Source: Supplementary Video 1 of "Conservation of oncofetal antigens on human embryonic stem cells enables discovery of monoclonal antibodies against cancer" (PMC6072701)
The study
The authors immunised mice with human embryonic stem cells to raise monoclonal antibodies, and test how one of them, A19, interacts with human cancer cell lines and what it does to them.

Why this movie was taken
It is a live recording of MCF7 human breast cancer cells given chA19, a chimeric form of A19 with a human IgG1 backbone. The antibody was biotinylated and coupled to avidin/streptavidin-pHrodo Red, a dye that is dim at neutral pH and fluoresces most strongly in acidic surroundings such as endosomes. The dye appears to be the yellow signal, overlaid on a grey transmitted-light image of the cells. Single panel, filmed on a DeltaVision microscope. The printed clock runs from about 1 s to 1 h 30 min; 31 frames, so about 3 min apart if evenly spaced. Scale bar 15 µm. The first frame is yellow over the whole field, including outside the cells; the paper does not explain this, and it may be a display-scaling effect.

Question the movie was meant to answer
What happens to the labelled antibody on these cells over time, and where does dye signal appear, if at all?

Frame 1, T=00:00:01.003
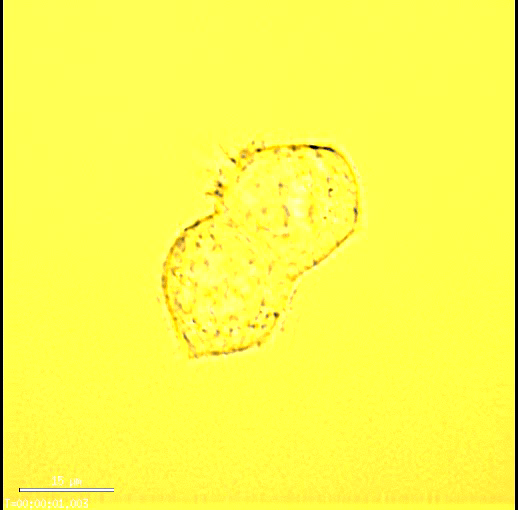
Two MCF7 cells, epithelial cells from a breast carcinoma, sit joined as a pair about 40 µm long, with the dye-tagged antibody chA19 as the probe. An antibody that binds a surface antigen can stay at the membrane, or be carried inward when the cell pinches off vesicles by clathrin-dependent or other routes. In cells generally, proton pumps (V-ATPases) then acidify those vesicles, from about pH 6 to 6.5 in early endosomes to below 5 in lysosomes, within minutes to tens of minutes. Because pHrodo brightens with acid, the movie tests whether chA19 reaches such compartments; antibody merely bound outside, at neutral pH, should stay dim.

At the start the cells look intact and attached: each keeps a continuous outline, they share a broad contact, and fine projections, probably filopodia or retraction fibres, extend from the upper cell beside the junction. The small dark bodies in the cytoplasm get their contrast from transmitted light and could be vesicles, mitochondria or lipid droplets; they are not evidence of antibody. Dye signal covers cell-free medium as well as cells, probably through display scaling, so this frame cannot show whether chA19 has bound or entered. Uptake would have to appear later as discrete bright spots inside the outlines.

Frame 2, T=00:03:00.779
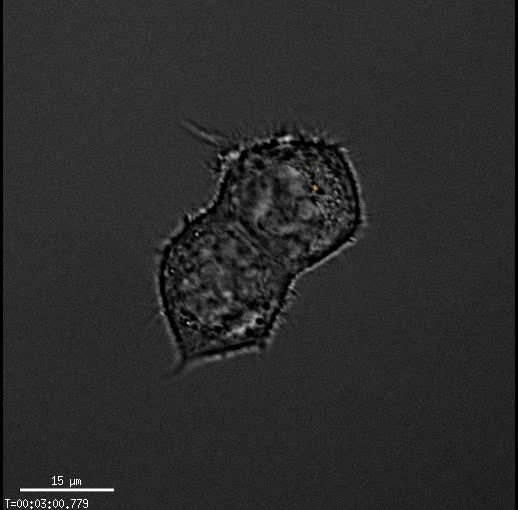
The upper cell now holds one small dye-bright spot, under 1 µm across, with a fainter one about 3 µm away. Both lie in granular cytoplasm beside what is probably the nucleus, some 6 µm in from the free edge. That size and place fit chA19 inside an acidified endosome; in other cells, vesicles can form and begin to acidify within a few minutes. The saturated first frame hides whether the spots were already there, and the clock may not start at antibody addition. A single spot could also be autofluorescence, or a dye aggregate on the cell above or below this plane.

Neither the outer membrane, the cell-cell junction nor the lower cell shows clear signal. This does not rule out surface-bound antibody, because pHrodo is dim at neutral pH. The medium is now dark, supporting a scaling effect at the start. Both cells stay attached and joined, with fine projections along much of their free margins, not only near the junction.

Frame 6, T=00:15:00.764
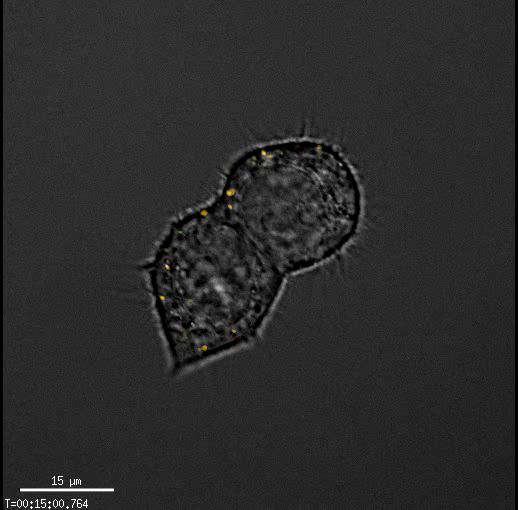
Both cells now appear to be gathering chA19 into acidic vesicles. The one or two bright spots in the upper cell have become a dozen or so across the pair, few and faint until about 9 min, then clearly more and brighter by 12 to 15 min. This steady gain, with the medium still dark, makes autofluorescence unlikely and fits successive endocytic vesicles acidifying and perhaps fusing. Most spots lie within 1 to 3 µm of the free margins, where early endosomes are often found, and almost none sit over the probable nuclei or along the shared contact. Some touch the outline, so surface clusters of antibody, perhaps cross-linked by streptavidin, remain possible. The first perinuclear spot has moved, faded or left the focal plane.

The upper cell has also lost its angular corners and rounded up, leaving thin fibres outside, probably through partial loss of adhesion or cortical contraction. The lower cell ruffled or blebbed at one corner around 6 to 9 min, then smoothed. Without an untreated control, neither change can be attributed to chA19.

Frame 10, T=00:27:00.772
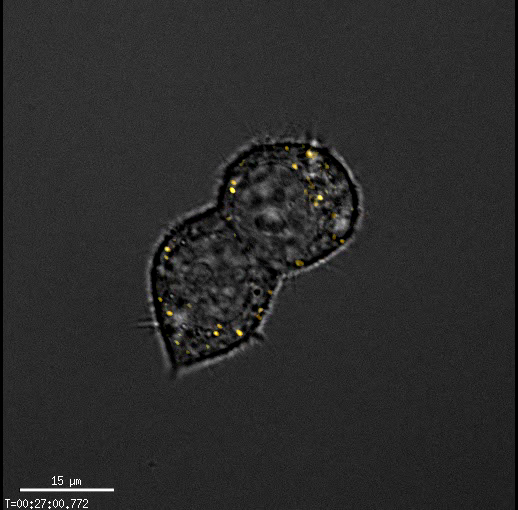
Both cells keep loading chA19 into acidic compartments, and some of these now lie deep in the cytoplasm. The dozen or so pHrodo spots have become roughly 25 to 30, several of them brighter. The rise is uneven: the lower cell showed few spots at 18 min and more from 21 min, partly because vesicles drift through the focal plane.

In the upper cell, spots lay mainly under the outer margin at 18 to 21 min. By 24 to 27 min a group also sits in the granular cytoplasm beside the probable nucleus, up to about 6 µm from the edge. Surface clusters explain these inner spots poorly. They fit endosomes moving inward, probably by dynein on microtubules, and acidifying as they mature, but 3 min gaps prevent tracking single vesicles. Without a lysosome marker, the final compartment is unknown.

Many spots stay peripheral, perhaps newer endosomes. The nuclei remain free of clear signal, and both cells stay intact and joined.

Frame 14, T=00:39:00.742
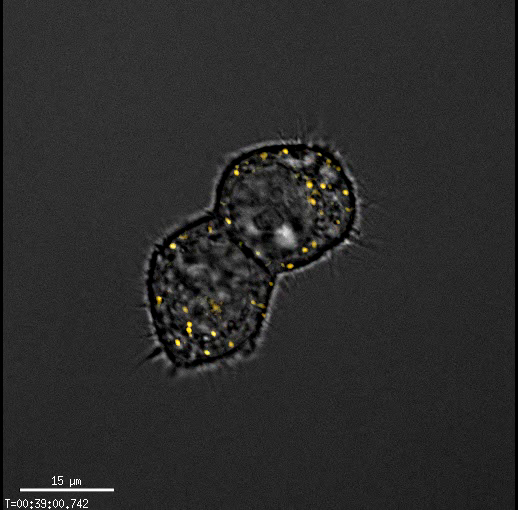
Both cells keep gathering chA19 into acidic vesicles at about the earlier pace. The 25 to 30 pHrodo spots have become roughly 35 to 40, and total signal is about 1.7 times that at 27 min. Nearly all the gain comes by 33 min; the dip and recovery since then could come from vesicles crossing the focal plane. In the upper cell, an inner group persists along the probable nuclear edge in every frame, which strengthens the case for endosomes collecting there, perhaps near the microtubule-organising centre. The lower cell gains a similar deep cluster at 30 min, a hazy patch 8 to 10 µm from the margin that persists and fades somewhat. Its blur suggests vesicles just above or below this plane, not dye inside the nucleus.

A ring about 2 µm wide in the upper cell at 33 min could be a larger endosome or macropinosome, or a defocused vesicle. A few spots now lie near the shared contact, previously almost empty.

The lower cell blunts its pointed corner after 33 min, leaving fibres outside, as the upper cell did earlier. The pair stays joined and intact.

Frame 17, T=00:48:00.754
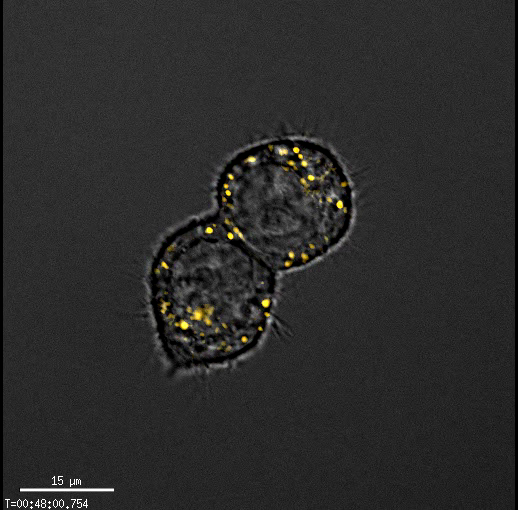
Both cells gain acidic chA19 signal faster than before. Total pHrodo signal nearly doubles between 39 and 48 min, almost all of it after 42 min, and the spots go from about 40 to about 50. Deep and peripheral compartments both brighten, so this is not just transfer from one to the other. Several spots also look larger, up to about 1.5 µm. More loaded endosomes, fusion, further acidification and continued delivery could each contribute, although display saturation also enlarges bright spots and vesicles may have come into focus.

In the lower cell, the deep hazy patch is faint at 42 min and then strengthens through 48 min at the edge of the probable nucleus. In the upper cell, the inner group packs into a bright clump beside the nucleus at 45 min, then looks looser at 48 min. Both fit late endosomes or lysosomes gathering near the microtubule-organising centre, but remaining mobile. Peripheral spots persist, and more line the margins near one end of the shared contact, so newer endosomes probably still form.

The upper cell rounds further. The lower cell's corner is pointed again at 42 to 45 min, so its earlier blunting was not lasting. The pair stays joined and intact.

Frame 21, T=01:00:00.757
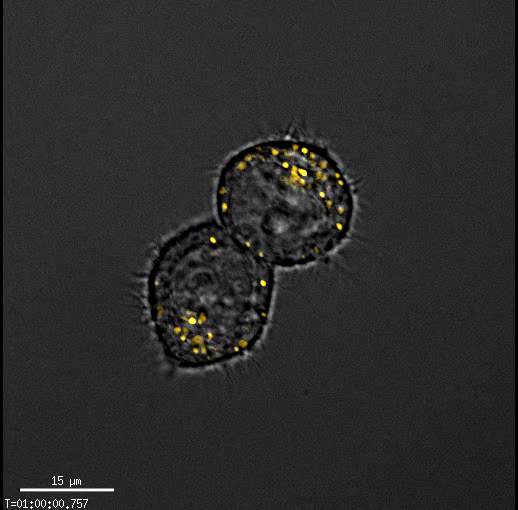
Both cells now hold much of their visible chA19 in a cluster beside the nucleus, on the side facing away from the neighbour, while total signal has stopped rising: it stays within about 12% of its 48 min level, with roughly 35 to 50 pHrodo spots. In the upper cell this cluster is only a faint haze at 51 min, then strengthens from 54 min and stays bright. In the lower cell a compact patch at 51 to 54 min resolves into separate spots by 57 to 60 min, some nearer the outer pole. This supports the earlier idea that the patch was a crowd of vesicles, although a focus shift could also separate them.

Spots lining the shared contact at 54 min are mostly gone by 57 min, and the lower cell's peripheral signal falls to about half its 48 min level by 60 min. Inward transport outpacing new uptake, perhaps as surface antigen runs down, would fit, but so would vesicles leaving the plane. The nuclei stay free of clear signal, and the pair remains joined and intact.

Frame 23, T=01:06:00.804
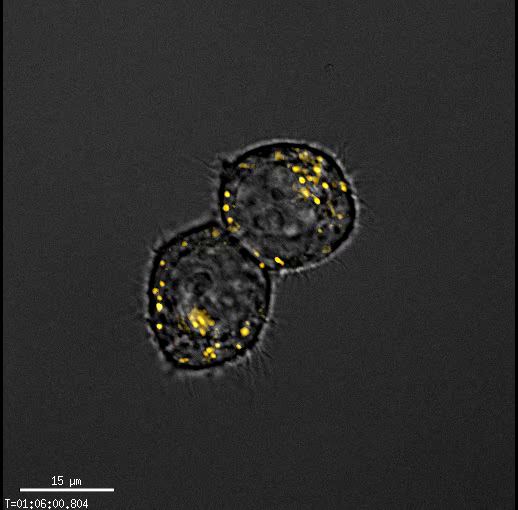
Both cells keep chA19 in two acidic pools, one beside the nucleus and one beneath the membrane, and the outer pool has not run down. In the lower cell, the margin that had only a couple of faint spots at 1 h holds three bright ones by 63 min and about six by 66 min. This weakens my earlier suggestion that uptake was falling behind inward transport. These could be newly acidified endosomes, older ones carried outward by kinesin, or vesicles re-entering the focal plane; pHrodo cannot tell them apart.

The lower cell's perinuclear group, separate spots at 1 h, is a haze at 63 min and a dense, brighter patch with spots inside it at 66 min. Such reversals fit a mobile crowd of late endosomes or lysosomes partly out of focus. The upper cell's cluster meanwhile loosens into spots spread between nucleus and outer margin. Spot number changes little, but total signal rises by about a third from 1 h, mostly in the lower cell, to its highest so far. Loading or acidification therefore probably continues after the pause before 1 h, although refocusing could supply part of the gain. The pair remains joined and intact.

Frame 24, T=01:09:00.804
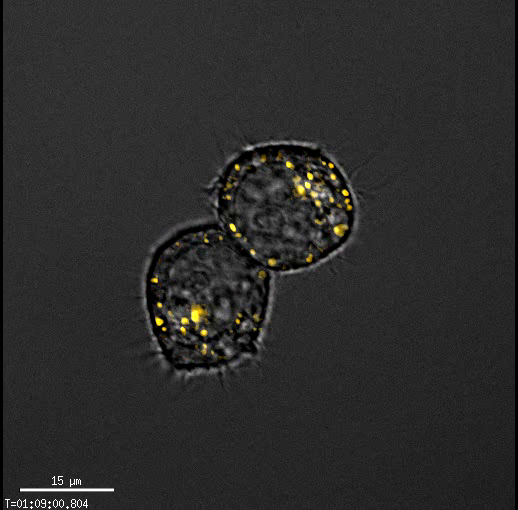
Both cells keep rearranging chA19 among acidic vesicles without clearly adding more: the pHrodo spots stay at roughly 40 to 45. In the lower cell, the hazy patch beside the nucleus condenses into a bright body about 2 µm long with a few separate spots around it, while the spots near the outer pole thin out. Late endosomes clustering or fusing there would fit, but so would a small focus change, and 3 min gaps cannot show whether the polar vesicles moved inward.

The upper cell keeps its perinuclear group and has more spots beneath its outer margin, including a body about 2 µm wide where there was little signal before. This could be an enlarged endosome or several packed together.

The lower cell's rounded outer pole has flattened between two corners, one irregular, probably through cortical actin remodelling or altered adhesion. Its corners have come and gone before, so this need not be antibody damage. The pair stays joined, with continuous outlines.

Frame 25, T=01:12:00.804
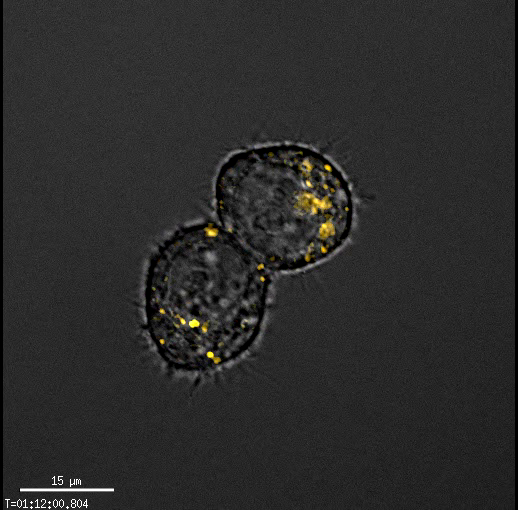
Both cells still hold chA19 in acidic compartments, but fewer are in view: the 40 to 45 pHrodo spots have fallen to roughly 25 to 35, while total signal drops by only about a fifth. The two cells lose different pools within one interval. The upper cell loses more than half its peripheral signal, including nearly all spots along its side of the shared contact, while its deep signal increases. The lower cell loses about half its deep signal and several marginal spots. A shift or tilt in focal plane explains this mixture more simply than simultaneous recycling, degradation or loss of acidity.

The upper cell's separate perinuclear spots give way to a hazy patch about 6 µm long, with a second patch near the outer margin where the 2 µm body lay. Both probably represent crowded late endosomes or lysosomes, partly out of focus. In the lower cell, the haze beside the nucleus is gone, leaving one bright body and a short row of spots, and a new cluster about 2 µm wide appears near one end of the contact, through either vesicle movement or refocusing.

The lower cell's flattened outer pole has rounded again, so that change was reversible, which argues against lasting damage. The pair stays joined and intact.

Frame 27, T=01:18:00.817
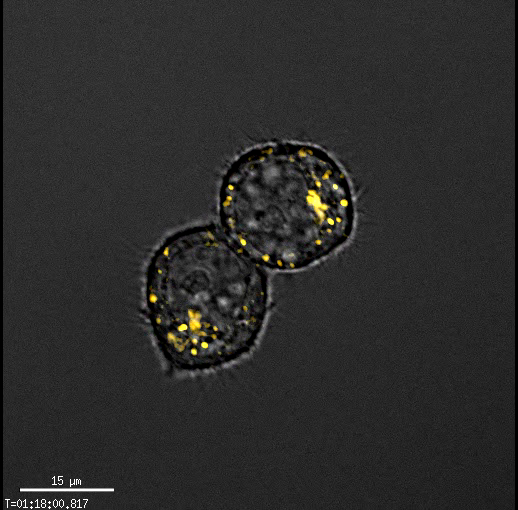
Both cells show the missing chA19 vesicles again, so the drop at 72 min was not lasting loss of antibody or acidity. The pHrodo spots return to roughly 40 to 45, partly by 75 min and further by 78 min, when they line much of the upper cell's margin, including its side of the shared contact. Total signal also returns to about its 66 to 69 min level. Recovery this quick and complete supports a focal-plane shift and leaves little sign of net gain since 66 min, although some new uptake could be hidden within it.

The perinuclear pools become more distinct. In the upper cell, the haze sharpens into a bright body at 75 min, then a lumpy one about 5 µm long against the probable nuclear edge; late endosomes or lysosomes packing together would fit, as would refocusing. The lower cell's pool is already back as a large bright patch at 75 min and gains bright separate vesicles toward the outer pole, while its cluster near the contact is gone by 75 min.

The upper cell is now nearly circular, and the lower cell's corner is pointed again. Both remain joined, with continuous outlines.

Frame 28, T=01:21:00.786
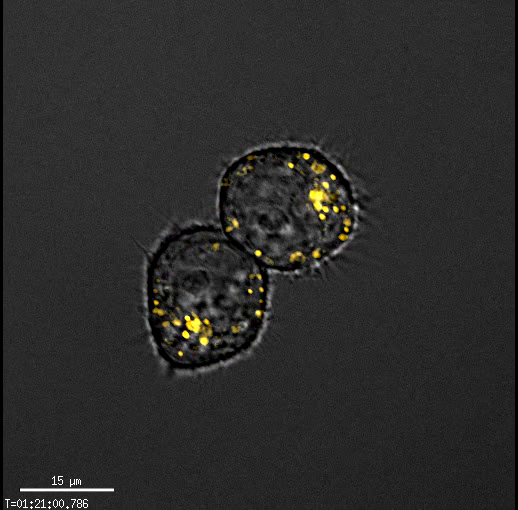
Both cells keep chA19 in the same two acidic pools, with the pHrodo spots still at roughly 40 to 45. Total signal nevertheless reaches its highest so far, about a sixth above 78 min and mostly in the upper cell, so loading or acidification has probably not stopped. In the upper cell, the elongated perinuclear body becomes a compact, bright clump ringed by separate spots. In the lower cell, the patch and the hazy group toward the outer pole give way to one dense cluster with satellites. Late endosomes or lysosomes drawing together would fit in both, though a small focus change could also tighten and brighten them.

The upper cell also shows two dimmer bodies about 2 µm wide beneath its margin, each brighter at the rim than inside. They could be enlarged endosomes or macropinosomes with antibody near the membrane, rings of small vesicles, or defocused spots.

The lower cell gains several spots along the margin leading away from the contact, so its peripheral pool is not exhausted. The pair stays joined, with continuous outlines and nuclei free of clear signal.

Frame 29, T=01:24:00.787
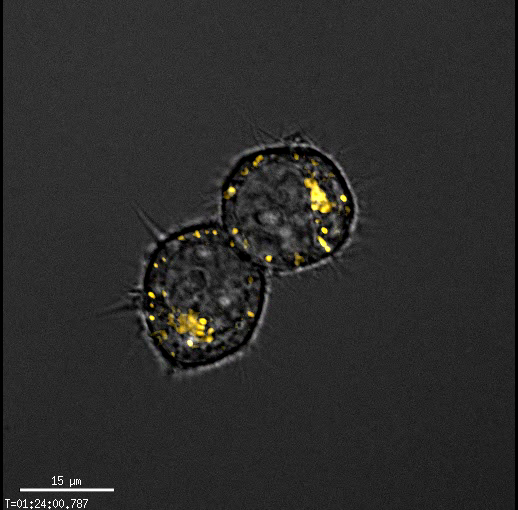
Both cells keep most of their visible chA19 in the perinuclear pool while the vesicles around it are redistributed; pHrodo spots stay near 40 and total signal holds at its 81 min level. In the upper cell, the clump and many of its satellites give way to one lumpy body about 6 µm long beside the probable nucleus, as at 78 min. Late endosomes or lysosomes packing together would fit, as would refocusing. Nearer the contact, a streak about 2 to 3 µm long could be adjoining vesicles, a tubular endosome, or one vesicle moving during exposure.

Of the upper cell's two dimmer bodies, one is gone and the other is now a few small spots, which favours vesicle clusters over stable macropinosomes. The lower cell's pool spreads into a hazier patch, and its peripheral spots thin along one margin but appear along another beside the contact.

Longer spikes, probably filopodia or retraction fibres, now show on the lower cell's outer side. The pair stays intact and joined.

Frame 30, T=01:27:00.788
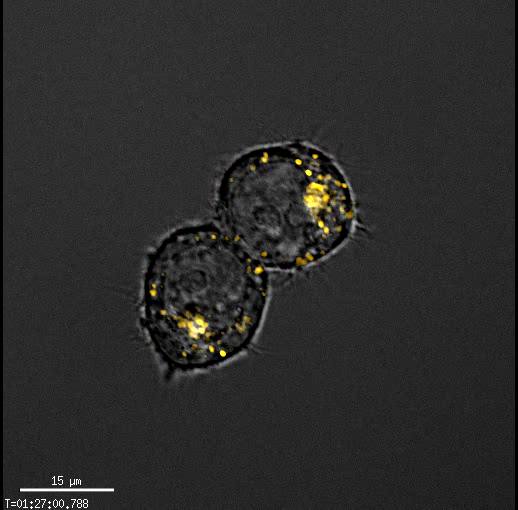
Both cells keep chA19 in acidic vesicles concentrated on the side facing away from the neighbour, with no clear gain in total loading: pHrodo spots are roughly 40 to 50, within earlier variation. In the upper cell, the elongated perinuclear body becomes a rounder clump about 4 µm wide, with many small vesicles filling the cytoplasm out to the margin. In the lower cell, the hazy patch tightens into a bright core about 3 µm across. Clustering and dispersal of late endosomes or lysosomes would fit, as would refocusing.

The probable nuclei, each with what may be a nucleolus, stay signal-free and take up much of the contact side. The pool's polarity may therefore partly reflect where cytoplasm is available, not only transport to a microtubule-organising centre.

Two separate spots lie near the upper cell's former streak, favouring adjoining vesicles over a tubule. The lower cell's long spikes are no longer visible, through retraction or defocus. Both cells remain intact and joined.

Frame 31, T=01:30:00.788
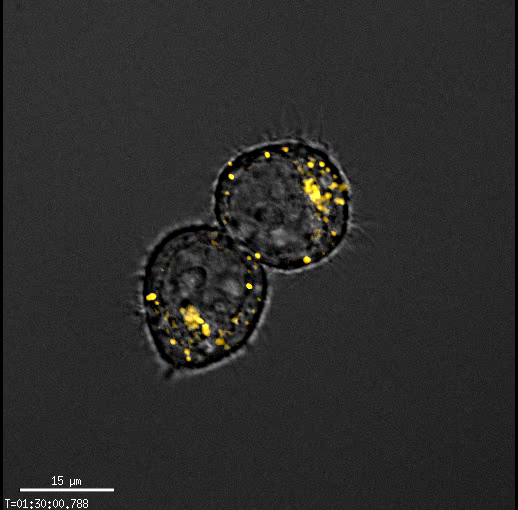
Both cells end the recording with chA19 still held in acidic vesicles: pHrodo spots remain roughly 40 to 50, and total signal is close to the level first reached at 81 min. The upper cell's rounded clump has become a lumpy band about 6 µm long along the probable nuclear edge, and the lower cell's core now forms a patch with distinct bright bodies at one end. The upper cell's pool has switched between compact and elongated since 78 min, so these shape changes look like mobile late endosomes or lysosomes, or refocusing.

Peripheral vesicles persist, with more bright spots along the upper cell's margin away from the main pool, so uptake or outward transport may continue. Compared with 48 to 60 min, signal deep in the cells has grown by half or more while peripheral signal is about the same. That fits a peripheral pool refilled about as fast as it empties inward, though further acidification of deep vesicles would look alike.

Over 90 min, the movie supports chA19 entering these cells and reaching acidic compartments. It cannot identify lysosomes, or show whether entry is antigen-specific without a control antibody. Both cells remain intact and joined, with no visible sign of death.

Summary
MCF7 cells can take a surface-bound antibody into vesicles, which proton pumps acidify. pHrodo then brightens, so bright spots report chA19 in acidic compartments rather than all the antibody present. The saturated first frame shows only two intact, joined cells. One clear spot and a fainter one are present at 3 min, and about a dozen by 15 min, mostly beneath the free margins. By 27 min there are 25 to 30, some deep in the cytoplasm, by 39 min about 35 to 40, and by 48 min about 50, when total signal has nearly doubled in 9 min.

After 48 min spot number no longer climbs; it stays mostly between 35 and 50, with a dip at 72 min that was probably a focus shift. Total signal does not stay flat. It pauses until about 1 h, reaches a new high at 66 min and another at 81 min, then holds, ending about one and a half times its 1 h level. Nearly all of this late rise lies deep in the cells, in a pool beside each nucleus, probably late endosomes or lysosomes, while peripheral signal stays roughly constant. Both cells rounded with little change in footprint, without visible death.

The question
The movie answers this partly. Dye signal appears as discrete spots inside both cells, first near the margins (15 min), then also beside the nuclei (27 and 39 min), where it forms large clusters (66, 81 and 90 min). The medium stays dark after the first frame, and the probable nuclei stay free of clear signal. This strongly supports chA19 conjugate being internalised into acidic compartments.

Surface binding is not shown, because pHrodo is dim at neutral pH. Without an isotype control, lysosome marker or pH-neutralising treatment, the movie cannot establish antigen-specific entry or the final compartment. The avidin/streptavidin link matters too: in other cells, crosslinking biotinylated antibodies with streptavidin triggers uptake and redirects them to lysosomes (PMC4700114), so chA19 alone might travel differently. Only two cells are seen, in one focal plane.

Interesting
The peripheral pool holds steady after 48 min while the deep pool grows by half or more by 78 to 90 min. The simplest reading is flow: new endosomes form beneath the membrane about as fast as older ones move inward. But lysosomes near the nucleus are more acidic than peripheral ones in other cells (PMC12864862), so deep vesicles could brighten without receiving more antibody, and some peripheral vesicles could be old ones held or carried outward. I am fairly sure of the pattern, not its cause. Washing out free antibody, pairing pHrodo with a pH-insensitive dye, and faster three-dimensional imaging with Rab5 and LAMP1 markers would separate these.

The shared contact shortens from very roughly 17 µm at the start to 13 µm at 39 min and 10 µm at 90 min, as both cells round up. chA19 might weaken adhesion, but incomplete spreading, phototoxicity or focus could also explain it. I am fairly sure of the shortening, not its cause. Isotype-treated and untreated pairs, with E-cadherin labelled, would test this.

Both perinuclear pools face away from the neighbour (66 to 90 min). This could reflect centrosome position set by the contact, or simply where cytoplasm is available. The pattern is clear, but in only one pair. Labelling centrosomes and nuclei in many pairs, and depolymerising microtubules, would separate these.

